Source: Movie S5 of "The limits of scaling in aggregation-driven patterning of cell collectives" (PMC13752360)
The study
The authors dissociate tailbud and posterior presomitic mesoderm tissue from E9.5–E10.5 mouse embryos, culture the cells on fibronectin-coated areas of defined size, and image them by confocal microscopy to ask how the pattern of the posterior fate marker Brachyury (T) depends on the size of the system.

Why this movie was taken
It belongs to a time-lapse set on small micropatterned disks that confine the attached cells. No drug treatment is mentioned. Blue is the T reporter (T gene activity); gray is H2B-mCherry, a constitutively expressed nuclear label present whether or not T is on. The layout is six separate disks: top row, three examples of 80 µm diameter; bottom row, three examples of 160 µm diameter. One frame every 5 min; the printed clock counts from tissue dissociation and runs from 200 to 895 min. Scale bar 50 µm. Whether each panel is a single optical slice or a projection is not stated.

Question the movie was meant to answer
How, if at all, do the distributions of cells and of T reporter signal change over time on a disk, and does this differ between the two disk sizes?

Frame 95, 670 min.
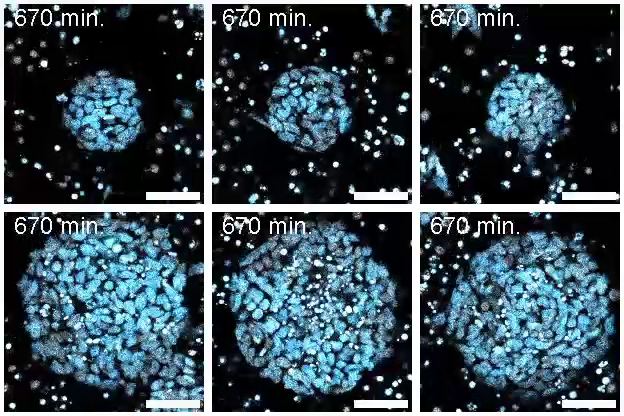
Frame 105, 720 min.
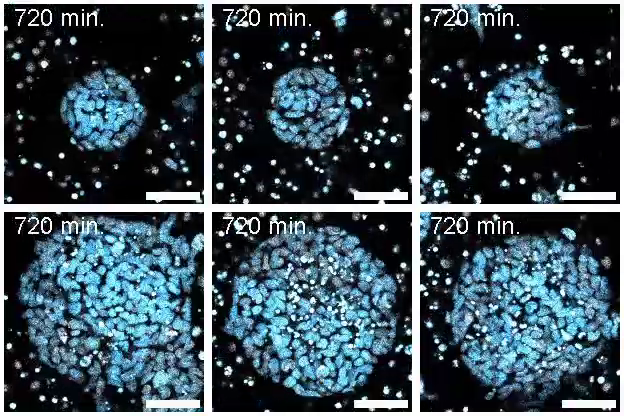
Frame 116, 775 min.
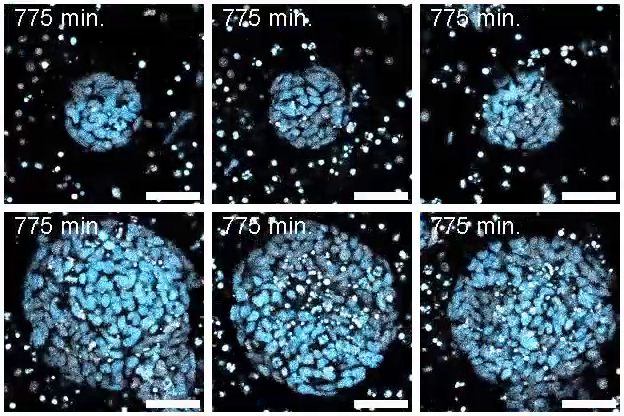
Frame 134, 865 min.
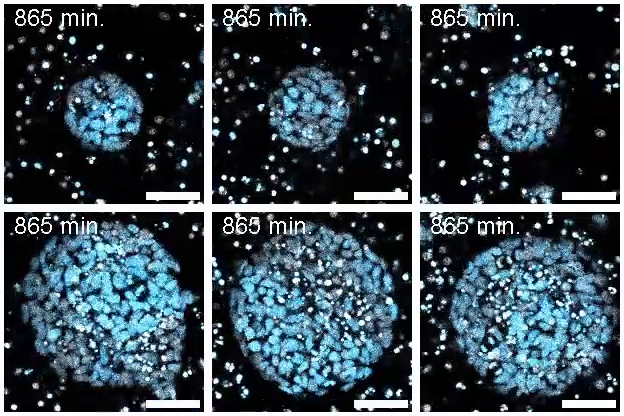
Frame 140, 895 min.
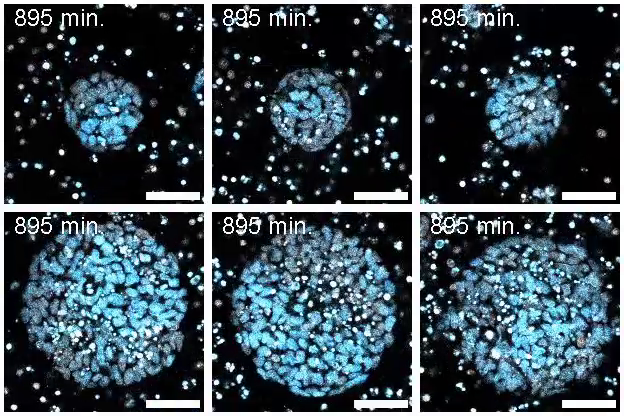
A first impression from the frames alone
An incoming lower-T group fuses but does not visibly mix with the T-high core. Seen: a group of cells enters from outside the disk at about 635-670 min and merges with the lower right. It stays distinctly lower in T than the core beside it to about 875 min, and its outward tail is drawn in by 880-885 min. The core occupies the upper and right part, away from the fusion. Inference: this is an accidental fusion experiment. Neighbours exchange freely elsewhere, so a border lasting more than three hours suggests differential adhesion, boundary tension or local fate reinforcement. Established: differing adhesion or cortical tension can keep cell populations apart. Alternatives are limited mixing time, or newcomers lying at another depth.

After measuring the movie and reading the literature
Incoming cells join an already dim disk edge
In one disk, a late-arriving group of cells joined an edge whose Brachyury signal was already low, so the lasting border is not a seam made by the fusion; whether cells avoid crossing it could not be measured.

Stated first: the test the reader's idea most needs, whether cells cross this border less than elsewhere, could not be done adequately. Tracks are short, and only 12 neighbour pairs could be followed across it; 4 separated within 30 min, not fewer than in comparison groups. Flow tracers proved too inaccurate over hours.

When dissociated tailbud cells settle on a small disk, high-Brachyury (T) cells gather into a domain beside cells with less T. The reader saw a stray low-T group join the first 160 µm disk, stay apart from the T-high core for more than three hours, and proposed a special boundary at the fusion.

The arrival is real: a group appears at about 630-640 min, touches at about 655-670 min, and its tail is drawn in by 885-890 min. It is lower in T than the core while the constant nuclear label is about equal.

The border did not arise from the fusion. In 11 of 11 frames before the group appears, the host's lower-right margin was already below the core. After contact, newcomers and host margin could not be told apart in any of 46 frames, though each frame has few nuclei. The T profile is flat across the join and rises further in, where it rose before the arrival. At contact, host low-T cells lie between newcomers and core.

Against this reading, the gap between core and margin grew after the arrival, from 0.24 to 0.50. But left-side sectors of the same disk, with no entry seen after 505 min, fell by similar or larger amounts. Of the other two 160 µm disks, disk 3 shows no clear border and disk 2 does, but outside cells overhung it earlier, so it is not a clean control. Similar domains are seen by eye in three of four other movies.

Little mixing is expected anyway: the paper's random-movement coefficient gives about 15 µm spread in this time (my arithmetic).

The source paper reports central and polar T patterns on these disks and filters out disks with late-entering cells. Its figures and SI could not be opened. Sorting of posterior cells to centres and anterior cells to edges is known in this tissue (PMC4752819).

Seen in one event in one disk: the newcomers join an existing low-T margin. Untested: what keeps the border, its depth, and whether the arrival strengthened it.

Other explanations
1. Seam created by the fusion and kept by adhesion or tension: needs a T step at the join (came out against, 0 of 46 frames), its absence before fusion (against, 11 of 11 frames) and reduced crossing (could not be tested adequately; 4 of 12 pairs, no sign of it). No cadherin or myosin image exists. About 5%. Adhesion or tension could still act at the disk's general core/margin border; the source paper leaves this open. 
2. Too little time to mix: the paper's fitted D of 0.25 µm²/min gives about 15 µm root-mean-square spread in two dimensions over 230 min (my arithmetic), about 1.5 nuclear spacings (10.6 px). Compatible with the best explanation, no barrier needed; D is the paper's fit to large wells, not measured here. 
3. Another depth: H2B level equal and nuclei resolved in the same image, but no z-stack, so overlap in depth is not excluded. About 5%. 
4. The arrival strengthened the existing polarity: the growing gap is compatible, but margin sectors without a visible entry fell similarly. About 10%.

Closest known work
Nearest: PMC4752819 (opened, keyword passages): randomized mouse PSM cells form foci with T high in the centre; posterior cells sort to the centre and anterior cells to the periphery, with graded adhesion molecules named as able to drive sorting. Same tissue and same high-centre/low-edge pattern; no small disks and no late entry. Left as new: only that in one disk a late group joined the low-T margin, an event the source paper filters out. 
PMC13752360 (source, opened in passages): same assay and pattern. 
PMC12621816 (opened, keyword passages): gastruloid model where adhesion sorting alone is not robust; a different system. 
PMC9033300, PMC7788919, PMC11607688: search entries only, not opened.

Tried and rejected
Corrected from my first draft: (a) disk 2 was called unfused; outside cells overhung it to about 500-545 min (outside area 4242-6561 px at 290-470 min, about 1100 by 560), so it is dropped as a clean control. (b) The statement that a host strip stays between newcomers and core to 890 min rested on flow tracers whose error is too large; kept only for first contact. The back-trace giving 59-72% newcomer material in the final low-T area is unreliable for the same reason. (c) The 'before' sample included frame 88, when the group was already in view but not touching; now frames 76-86. 
Against or useless: in frames 76-86 the newcomer box reads lower than the margin in 5 of 5 frames (median gap 0.37); the group is not yet there in the images and these are stray objects. Nucleus tracks are short (median 2-3 frames, 78-80% linked). A second group at upper right could not serve as a control because its box also holds host cells. B is at 250 or more in 9-15% of nuclear pixels, which compresses high T. Detections of the same nuclei recur between frames, so frame counts are not independent samples.

